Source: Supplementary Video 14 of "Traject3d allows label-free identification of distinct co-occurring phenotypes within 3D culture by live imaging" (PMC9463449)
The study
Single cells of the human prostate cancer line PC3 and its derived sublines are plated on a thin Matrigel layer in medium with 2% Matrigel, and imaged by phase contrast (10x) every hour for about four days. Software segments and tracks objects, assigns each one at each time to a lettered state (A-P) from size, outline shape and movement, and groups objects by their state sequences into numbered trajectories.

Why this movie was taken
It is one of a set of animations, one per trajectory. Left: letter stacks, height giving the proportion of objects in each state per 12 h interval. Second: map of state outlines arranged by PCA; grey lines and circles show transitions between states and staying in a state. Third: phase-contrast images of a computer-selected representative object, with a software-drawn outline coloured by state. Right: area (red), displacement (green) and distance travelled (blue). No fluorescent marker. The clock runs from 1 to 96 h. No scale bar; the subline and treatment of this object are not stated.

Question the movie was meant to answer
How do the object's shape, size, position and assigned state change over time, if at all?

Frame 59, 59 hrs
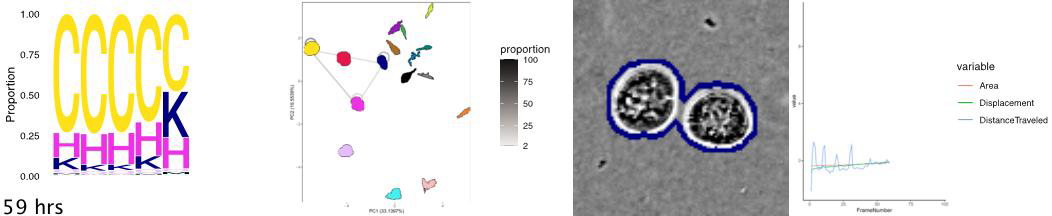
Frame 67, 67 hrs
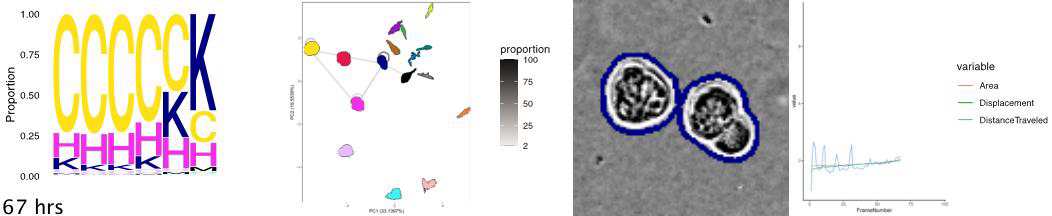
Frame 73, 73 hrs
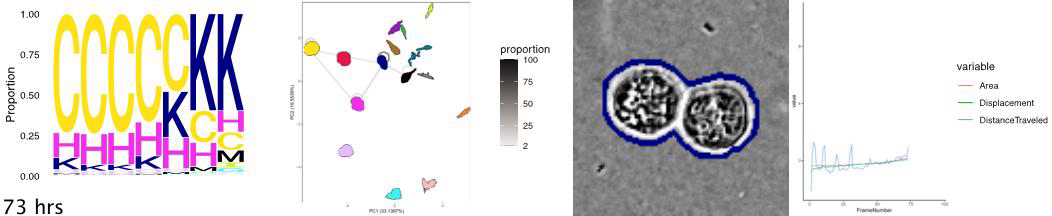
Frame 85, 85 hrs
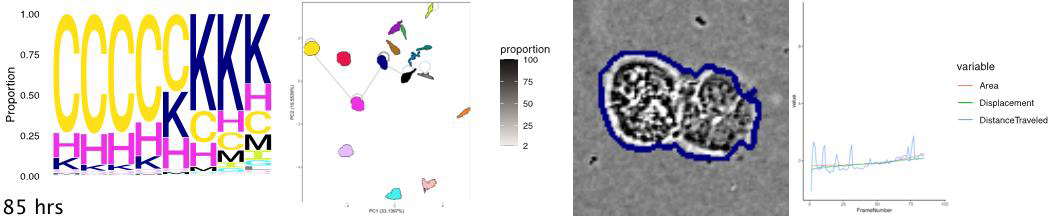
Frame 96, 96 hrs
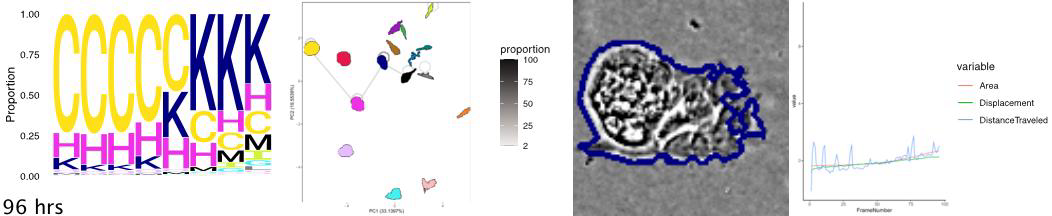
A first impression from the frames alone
Touching clusters in the same gel take opposite fates: one spreads, one stays domed. Frames: from 77-79 h the neighbour becomes angular, sends out processes and resolves into flattened cell profiles, while the tracked cluster a boundary away keeps a round, high-contrast dome to 96 h. Both began as similar round bodies in shared medium, so timing and bulk medium alone do not explain the split. Inference: heritable cell state, local matrix thickness, contractility or cluster size could set the threshold. Spontaneous switching of PC3 spheroids to an invasive form is known from other work, so the contrast within a touching pair is the unusual part.

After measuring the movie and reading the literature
Touching cancer cell clusters: one spreads, one domed
In one touching pair of prostate cancer cell clusters, one flattened from about 77 hours while the other stayed domed to about 88 hours, but by 93 hours flat cells also lay along the domed one's base, and mixed behaviour between nearby PC3 clusters was already known.

This rests on one pair of touching clusters, and the film cannot test why they differ.

The two bodies are separate at the first hour, grow, and share an outline from about 52 h. Both stay round with equal bright rims until 76 h. From 77-79 h the right-hand cluster becomes angular, sends out thin processes, and from about 83 h shows flat polygonal cells. Its outward rim falls from 91 to 44 grey levels above background, while the tracked cluster keeps about 90 to 88 h; the tracked rim is brighter in 20 of 20 frames after 77 h. Both are in the same image, so focus or scaling does not explain this.

The claim that the tracked cluster stays domed to 96 h needs narrowing. From 89 h its lower-left rim fades from 97 to 52, and ragged outline there reaches 300 px, as much as on the neighbour. Flat cells lie along its base. They look continuous with the neighbour's sheet, so creeping neighbours are my first guess, but the cluster's own cells could be spreading late. The reader's refutation test is partly met.

Other measurements also speak against a clean contrast. The bodies differed in size and texture from the start, the neighbour grew 29% against 9% before spreading, and interior contrast and solidity did not register the change.

I favour, at about 50%, ordinary state differences between separately founded clusters; delayed spreading of the second is next at 30%. The paper calls these structures clonal and reports near but noncontacting clusters behaving differently. An earlier study found PC3 cultures mixing migratory and spherical clusters, and isolated subclones that keep each form. Spontaneous switching is also known. For this pair, clonal difference is inference.

No clear repeat appeared in five movies. Video 19's ragged partner shrinks. In printed stills, one joined pair becomes a single body (Trajectory 23), against independent fates, and one rounded group is bridged to a flat body (Trajectory 10), perhaps for them.

The source prints this object in Supplementary Figure 11B, with dome and flat body visible at 84 and 96 h, but I found no comment on their difference. A reviewer noted that this movie shows aggregation, and the authors accepted that merging can resemble non-round states. What is left as new is the timing: about 25 h of contact did not synchronise one pair over the next 11 h. Counting agreement in touching and distant pairs in the original fields would decide whether that is general.

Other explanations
1. Same fate at a different time (about 30%). For: tracked lower-left rim loss and process at 89-96 h; PC-3 cultures reported to convert throughout in time. Against: upper rim 79-81 from 89 h, little changed; flat cells look continuous with the neighbour. Film ends at 96 h.
2. Neighbour cells creeping round or under the dome: not exclusive of the others; about 60% as source of the flat cells at 93-96 h. For: continuity by eye. Against: origin cannot be followed hourly without a marker.
3. Local matrix thickness or height (about 12%). For: thin coat can vary. Against: adjacent bodies, equal rims at 61-76 h. No z data.
4. Size or growth-rate threshold (about 5%). For: neighbour grew 29% against 9%. Against: areas within 6% at 73-76 h.
5. Focus or segmentation artefact (about 3%). Against: same frame, 20 of 20 frames, visible by eye. The state label K, however, comes from a merged outline and does not measure spreading.

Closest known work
Nearest: PMC3554680 (opened): most PC3 cells migrate collectively in 3D Matrigel while a few stay in spherical clusters; subclone PC3e stays spherical, PC3n elongates and migrates. Same: mixed round and invasive clusters, with subclones that keep each form. Differs: no touching pair followed.
PMC9463449 (source, opened): near noncontacting clusters differ; the touching pair itself is printed in Supp Fig 11B without comment.
PMC2862707 (opened): PC-3 and PC-3M spheroids switch spontaneously from round to invasive (about days 10-13 and 6-8); RWPE-2 lines form both forms together. Differs: later timing, no pairs.
PMC5871765 (OrganoSeg; not opened, abstract opening only): size and shape diversity within a culture.
Left as new: only the timing, in 1 pair, of divergence during contact.

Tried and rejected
Interior texture as a flatness measure: bodies already differed at 1-12 h and it did not change on spreading; the paper avoids texture because of focus. Solidity of watershed halves: insensitive. Video 19 as a repeat: ragged member shrinks. Trajectory 10 at 96 h as a repeat: stills only, unclear whether the flat body was the pair's partner or a later arrival. Literature searches for touching neighbours of unlike fate and PC3 3D heterogeneity gave no closer match.

